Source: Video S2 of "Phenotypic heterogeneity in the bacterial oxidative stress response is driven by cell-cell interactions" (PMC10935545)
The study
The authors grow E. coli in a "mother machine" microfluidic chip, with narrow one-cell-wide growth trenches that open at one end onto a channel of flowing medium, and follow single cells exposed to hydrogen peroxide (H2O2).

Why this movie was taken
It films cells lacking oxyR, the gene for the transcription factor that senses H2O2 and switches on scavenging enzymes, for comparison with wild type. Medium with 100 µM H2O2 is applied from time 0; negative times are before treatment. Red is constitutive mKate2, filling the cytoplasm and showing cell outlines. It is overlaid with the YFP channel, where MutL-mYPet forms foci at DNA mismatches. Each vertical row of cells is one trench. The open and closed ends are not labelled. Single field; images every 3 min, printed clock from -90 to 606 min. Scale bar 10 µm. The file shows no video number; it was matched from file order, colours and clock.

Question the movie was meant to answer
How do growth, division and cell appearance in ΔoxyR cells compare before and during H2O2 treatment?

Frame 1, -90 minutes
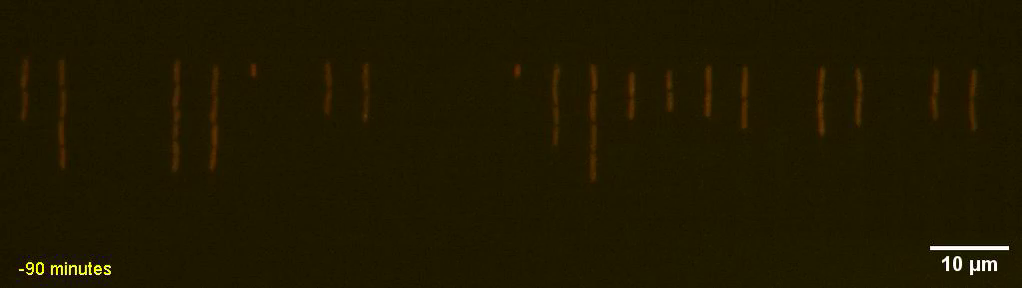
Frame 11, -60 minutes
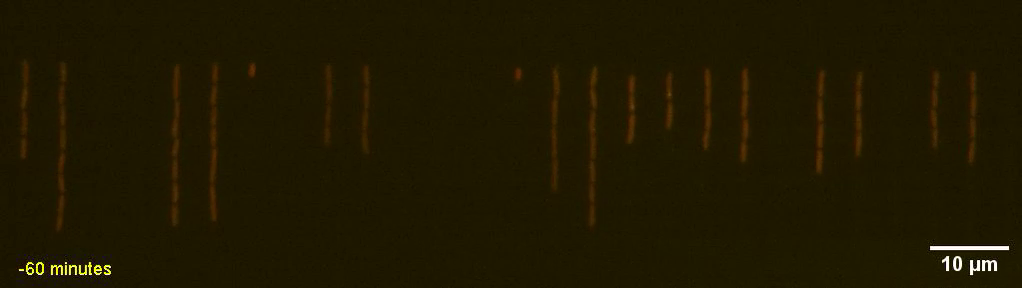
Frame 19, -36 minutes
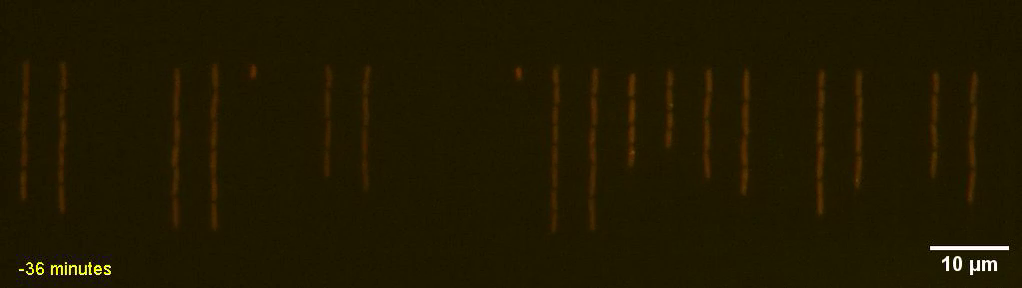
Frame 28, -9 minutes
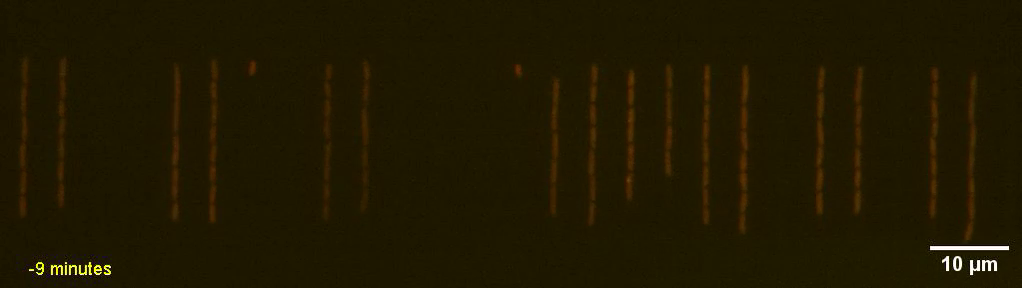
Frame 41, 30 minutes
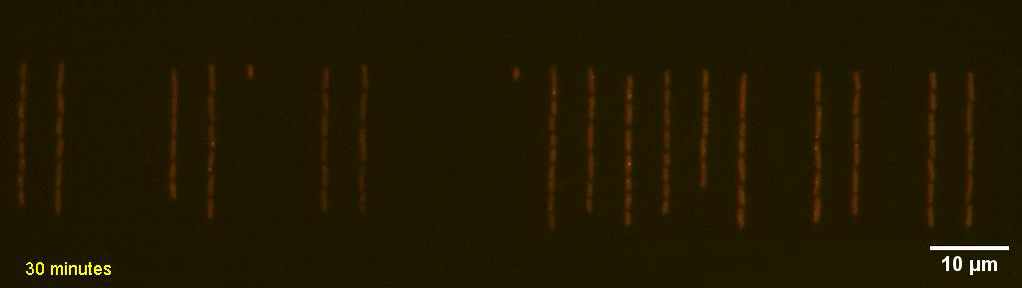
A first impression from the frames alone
One lineage carries MutL-mYPet foci before peroxide and stays focus-rich during it. Seen: this chain shows a spot in nearly every sampled frame from about -69 to 48 min, across more than one doubling, while most lineages show none before treatment. It then carries some of the brightest foci at 27-48 min, and at least one keeps its position in its cell from 27 to 48 min. Known: mismatch foci are normally expected to end with repair, so spots across generations are not simple replication errors. Inference: the lineage may have inherited poor repair, persistent damage, a mutator-like state or a MutL aggregate that marks it before stress. It still grew at about the normal rate.

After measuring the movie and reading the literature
Separate long-lived MutL spots, no proven marked lineage
In one of 16 rows of bacteria, what looked like repair-protein spots inherited through generations was two separate spots in two branches of the family, each lasting about one cell cycle, and nothing measured here shows that the row was marked before peroxide was added.

When E. coli copies its DNA it sometimes pairs the wrong bases, and the repair protein MutL gathers there as a spot. Most spots vanish within about a minute; errors that escape repair keep theirs for about one cell cycle (PMC10973407). The first reader saw one chain of oxyR-null cells with spots in nearly every frame from before peroxide until 48 min after it, and suggested a lineage marked before stress.

The decisive tests could not be run: there is no mutS deletion, no matched wild type, and no other viewed movie with a pre-treatment period. What follows separates what is seen from its cause, which is untested.

The spots are real. They exceed background noise, travel with the cells, and concentrate in this trench and its neighbour: 34 and 18 detections before treatment against 0-3 in each of 14 others.

The continuity is not one inherited focus. Focus A (-84 to -42 min) sat in the upper starting cell and then its lower daughter. As it faded, focus B appeared in a daughter of the other starting cell and stayed until +6 min. They lasted about 42 and 54 min where the chain doubled in 58. The neighbour held one similar focus. After peroxide, three sustained foci appeared in cells outside B's progeny; the one that kept its place sat in an arrested cell.

Some measurements favour the first reader. Both bright post-treatment foci lie in progeny of the starting cell that first carried A, although 4 of 7 cells then present did so (chance about 0.29). Trench 9 also has among the most long foci afterwards. This particular trench receiving two of three long foci has a post-hoc chance of 0.75%, though some trench doing so has 19%.

Others go against it. Across 16 trenches earlier foci do not positively predict later ones, and without trench 9 some settings give a negative correlation. A long focus followed in 1 of 2 trenches that had one before and in 7 of 14 that had not. With two such trenches, power is very low.

So a heritable mark is not supported but not disproved. Independent unrepaired mismatches are my first choice (about 50%). A brief dip in repair, already published for single microchannels, comes next (25%), then aggregates (15%), since A and C held off-centre positions.

One weak lead remains: 3 long foci in about 120 cell-generations exceeds the published wild-type rate more than tenfold, from one field and without matched controls.

The source paper counts each focus once and plots population rates; I found no lineage or lifetime analysis of this strain.

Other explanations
1. Transient low-repair state of 1-2 generations (~25%). For: PMC10973407 finds intervals under 40 min between long foci over-represented in single microchannels; A and B begin ~36 min apart; both bright post-treatment foci are in A's wider family. Against: 2 foci in one trench; chance clustering somewhere is 19%.
2. MutL aggregate (~15%). For: A and C keep a relative position (median 0.70 and 0.76, 0.76 um from the nearest pole) for 40-55 min. Against: B moves from mid-cell to about one-third; A and B are lost within a few frames; published mutS control has no foci. The key test, mutS deletion here, cannot be run.
3. Heritable mutator or repair-deficient lineage (~5%). For: repeated long foci before and after treatment in one trench. Against: one-frame spot at -12 in A's branch fits quick repair; B's progeny not focus-rich; trench 10 has no long focus after H2O2; no positive pre/post correlation. All weak, given n.
4. Imaging artefact (<3%). Spots exceed noise and move with cells. Trench 9's green level is highest (42.0 against 33-40), aiding detection, but its long foci survive normalisation.
5. Founders of trenches 9 and 10 related: untestable (~2%).

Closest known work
Nearest: PMC10973407 (Nat Commun 2024; opened). YFP-MutL in mother-machine E. coli: long-lived foci (>14 min, about a doubling time) mark unrepaired errors, 0.0014 per generation in wild type, and cluster in single microchannels for 1-2 generations. Same: cell-cycle-long foci, possible clustering in one trench. Differs: oxyR deletion, MutL-mYPet, 3-min frames, later H2O2. Left as new: only an instance in the oxyR mutant, and an untested hint of a higher rate.
PMC9827559 (EMBO Rep 2022, same group; opened): mismatch rate of oxyR-null before and during 100 uM H2O2 (Fig 2C, text and legend read), and a mutS control without foci. Counts each event once; no lifetime or lineage analysis in the passages read.
PMC8643705 (not opened; abstract only): heterogeneous alkylation repair; different stress.

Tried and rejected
Phase-correlation drift registration was unstable and a lone-cell drift estimate failed; column-profile and chain-top alignment used instead. Automatic boundaries sometimes include early constrictions, so relative positions jump; lineages were read from strips by eye plus cell order, not by an independent tracker. Automatic linking splits B at -18/-15 min and joins an early spot at 6-12 min to P1; both were corrected by hand. Pre-treatment foci as predictor of post-treatment foci: no positive correlation, low power. Searches for the Woo 2018 and Uphoff 2018 papers did not return them.

